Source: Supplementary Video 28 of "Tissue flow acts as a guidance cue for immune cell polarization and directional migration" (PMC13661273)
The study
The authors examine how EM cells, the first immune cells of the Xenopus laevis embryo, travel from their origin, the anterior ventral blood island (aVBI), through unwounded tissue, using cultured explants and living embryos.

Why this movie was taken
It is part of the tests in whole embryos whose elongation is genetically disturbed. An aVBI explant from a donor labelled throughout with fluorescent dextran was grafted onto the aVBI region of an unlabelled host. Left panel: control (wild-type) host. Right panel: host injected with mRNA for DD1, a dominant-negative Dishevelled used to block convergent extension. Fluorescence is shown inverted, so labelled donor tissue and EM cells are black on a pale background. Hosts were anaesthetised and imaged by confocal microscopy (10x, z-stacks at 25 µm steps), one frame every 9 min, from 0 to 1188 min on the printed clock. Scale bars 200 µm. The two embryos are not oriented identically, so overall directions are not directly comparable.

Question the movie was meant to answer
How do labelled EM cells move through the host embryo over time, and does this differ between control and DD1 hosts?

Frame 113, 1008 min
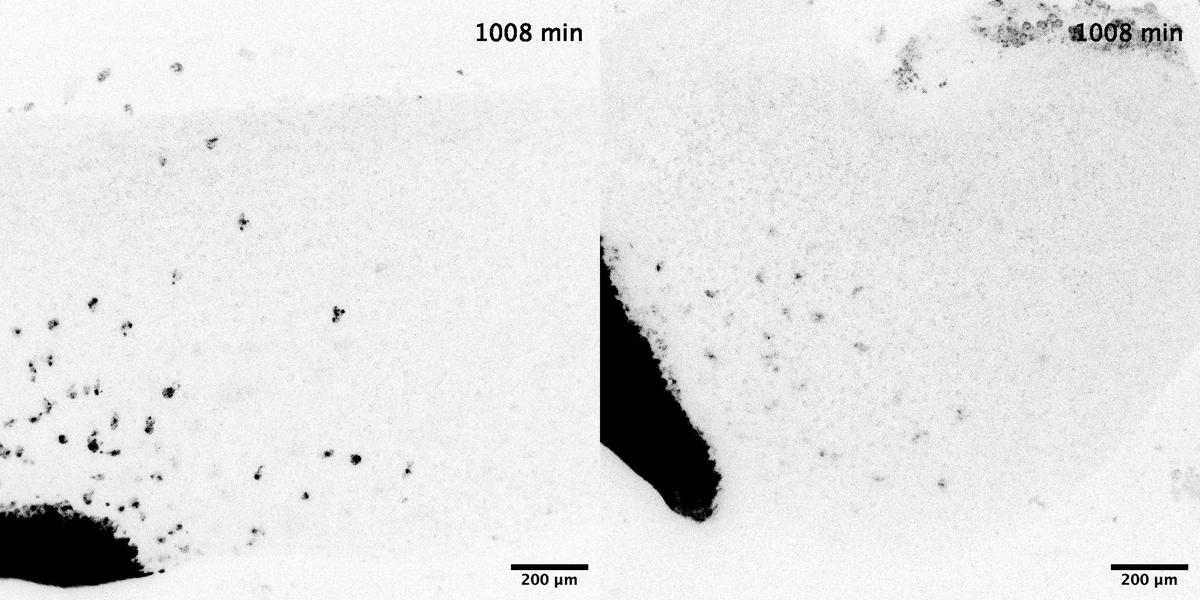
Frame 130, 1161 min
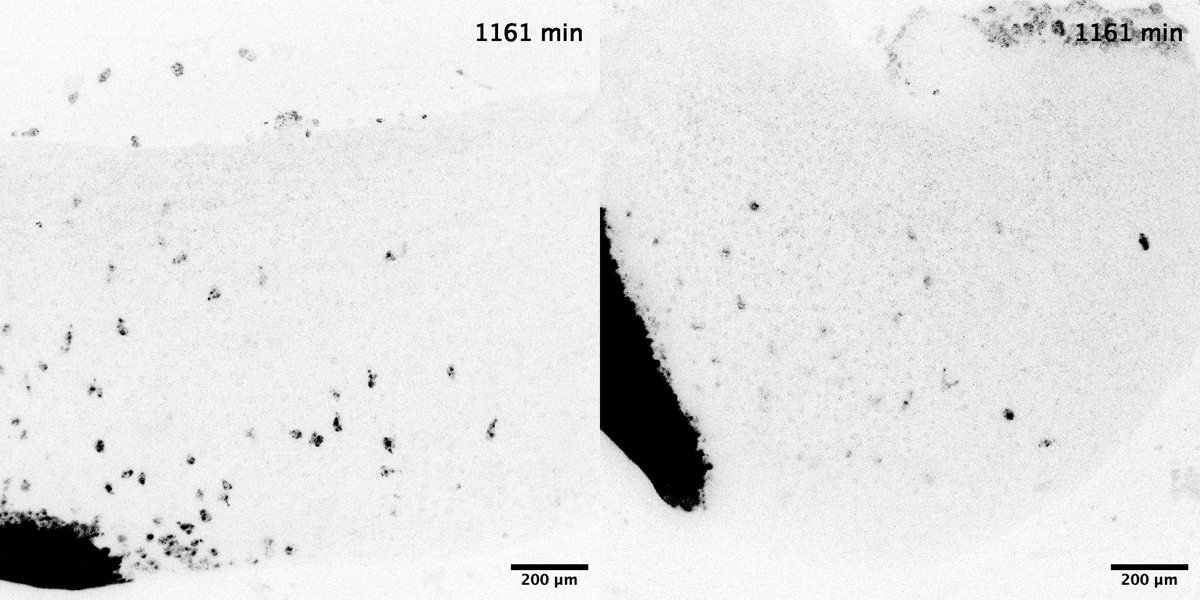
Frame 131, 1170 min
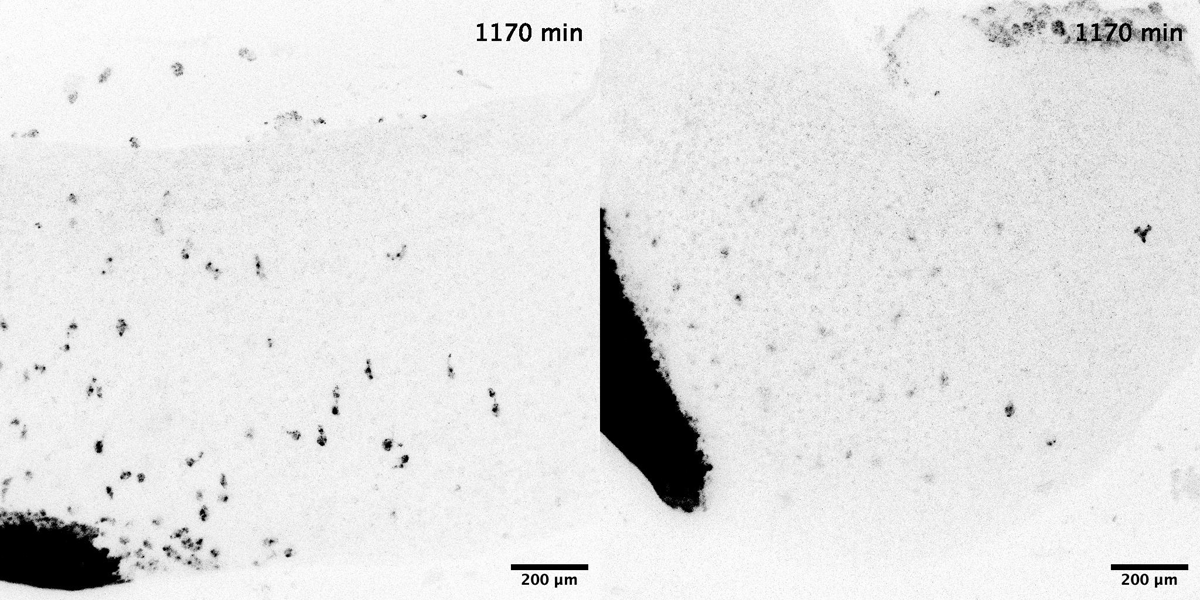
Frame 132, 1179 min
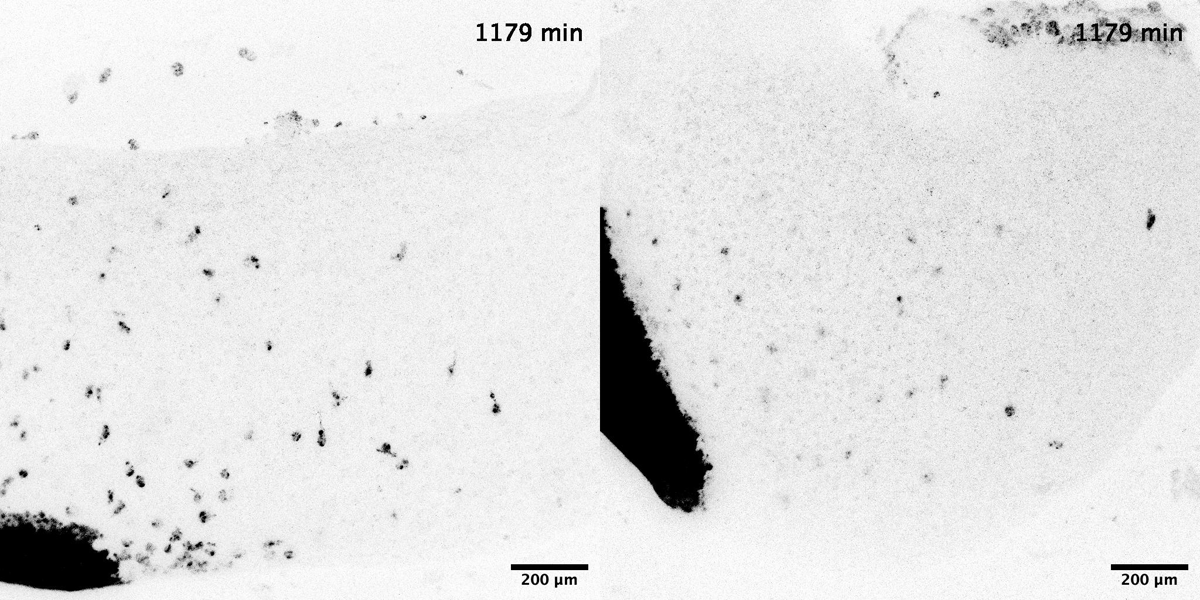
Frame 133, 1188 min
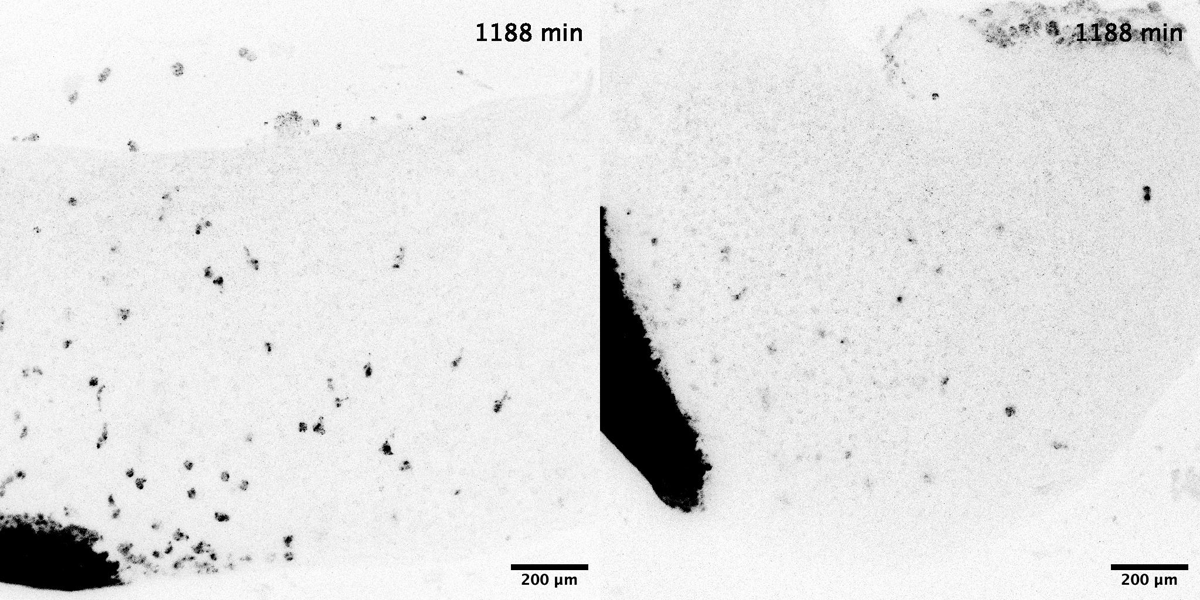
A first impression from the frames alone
The late control wave leaves by a narrower exit and stays crowded, unlike the earlier evenly spaced emigrants. Seen: early cells leave across the long margin facing the embryo and space out. From about 1062 min some twenty smaller-looking, paler bodies gather beside the tip, forming a low crowded band along the ventral edge, while the tissue off the former main margin becomes sparser. They remain clustered until 1188 min. Inference: either the exit route has moved, or the late leavers are a different aVBI derivative or a less mature state with weak mutual spacing. Established: dextran marks all donor tissue, not myeloid identity, so a second cell type is possible. Part of the crowd may be uncovered by tip recession.

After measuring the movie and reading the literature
Late immune cells gather at graft's rear tip
In one normal frog embryo, labelled cells near a transplanted immune-cell source shifted after about 17 hours from its long side to its rear tip, where they look crowded in a strip seen nearly edge-on; nothing measured marks them as a different cell type, and it was not shown that they left through the tip.

Two things must be said first. Cell identity, depth and a replicate embryo could not be tested, and tracking did not show cells leaving by the tip: only 4 of 36 late tip tracks begin within 60 um of the graft, 21 of 36 more than 120 um away.

What is seen is a change of place. In the control embryo, labelled objects near the long margin outnumber or equal those at the rear tip in all 57 frames from 60 to 116; from frame 117 the tip leads in 15 of 17. The rise holds under four detector settings. Some of the margin's fall is simply its shrinking visible length, but density there also drops, from 1.50 to 0.88.

The late cells are not a visibly distinct class. They match other cells present at the same time in area and brightness; the earliest emigrants were paler and smaller (seen). Only mid-movie margin cells are larger and darker. Net movement and persistence also match. The zone lengthens rearwards, although just 2 of 19 tracks leave it before the movie ends, so "remains clustered" is fair.

The crowding is real in the image, 31 um between neighbours against 42. Most of these cells lie near the ventral contour, where the embryo curves away. Unrolled onto a circular cross-section, spacing (45-53 um) and density (1.16-1.39) match earlier cells. On a flatter ellipse spacing nearly matches, but density stays about 1.3-1.6 times higher. As the true shape is unknown, foreshortening is likely but unproven. Cells at the same contour in another normal embryo look squashed.

Recession of the tip contributes: 85 of 201 late objects lie in or beside the graft's frame-100 footprint, though only 24 of 201 in that of frame 114, just before the steep rise. Cells may also rise from depth; the authors state that they cannot see beyond two or three layers.

The one DD1 host has no tip crowd, but its orientation differs. Donor label marks every cell, so another lineage cannot be excluded. The text read does not treat exit site or spacing; figure images could not be opened. The nearest paper opened already reports macrophages remaining ventrally while others disperse.

My reading: a real late gathering at the rear tip of one graft, probably ordinary cells partly crowded by viewing angle. A moved exit is possible; a new state or weak spacing is unsupported. A myeloid reporter, z-stacks and a ventral view would decide.

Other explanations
1. Uncovering by recession of the tip (main cause 20%). For: graft tip retreats from x=195 to 114 px; 85 of 201 late tip objects lie in or within 25 um of the graft's frame-100 footprint. Against: 24 of 201 for the frame-114 footprint, just before the steep rise, and 38 of 201 for frame 60; with a rough host-drift correction 62, 14 and 27. A contributor.
2. Graft roll or cells rising from a deeper layer into the imaged range (40% as a contributor). For: graft shifts ventrally, 21 of 36 tip tracks begin over 120 um away, and the authors say they cannot see beyond 2-3 cell layers. The projection cannot separate it. 
3. Moved exit route (0.45). For: counts. Against: only 4 of 36 track starts lie within 60 um of the graft.
4. Another aVBI derivative (10-15%). For: donor labelled throughout; explant has ectoderm and mesoderm. Against: appearance and motion alike. Needs markers.
5. Weak mutual spacing or an immature state (10-15%). For: raw crowding, the residual excess under the ellipse, 2 of 19 tracks leaving. Against: no residual under a circle; not paler than contemporaries.
6. Tip disintegration (10%). For: ragged tip, shrinking graft. Against: bodies have whole-cell area and move as other cells do.
7. Detector splitting: rejected as sole cause, 4 of 4 settings.

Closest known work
PMC3157588 (opened, passages): nearest. Stage-16 grafts of the ventral-midline myeloid domain, plus stains: macrophages begin to disperse but stay numerous at the ventral heart-forming region to stage 29, and lurp1-MO delays migration, which then starts from more lateral positions. Same: a ventral population remains while others disperse. Left as new: time-lapse counts moving from long margin to rear tip, in 1 embryo. PMC13661273 (source, opened): cells leave singly and spread with tissue flow; place of exit over time not analysed in the text read. PMC13607135 (opened, passages): aVBI clusters and dispersed cells, numbers and distances of migration. PMC4398973 (abstract only): Drosophila haemocytes dispersing by contact inhibition.

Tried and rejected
Smaller or paler late cells: rejected against contemporaries. Slower or less persistent late cells: rejected on 19 tracks, though 9-min linking in a crowd breaks often. Recession as sole cause: rejected, but it covers up to 85 of 201 objects. Detector splitting as sole cause: rejected. Foreshortening as complete explanation: not established, fails on density under a flatter ellipse. A first detector that picked up graft-edge objects was discarded. Automatic detection of the ventral edge was unstable, so 4 hand-set contour positions were compared. Tests that could not be run: marker identity, z-depth, ventral view, longer movie, replicate embryos.

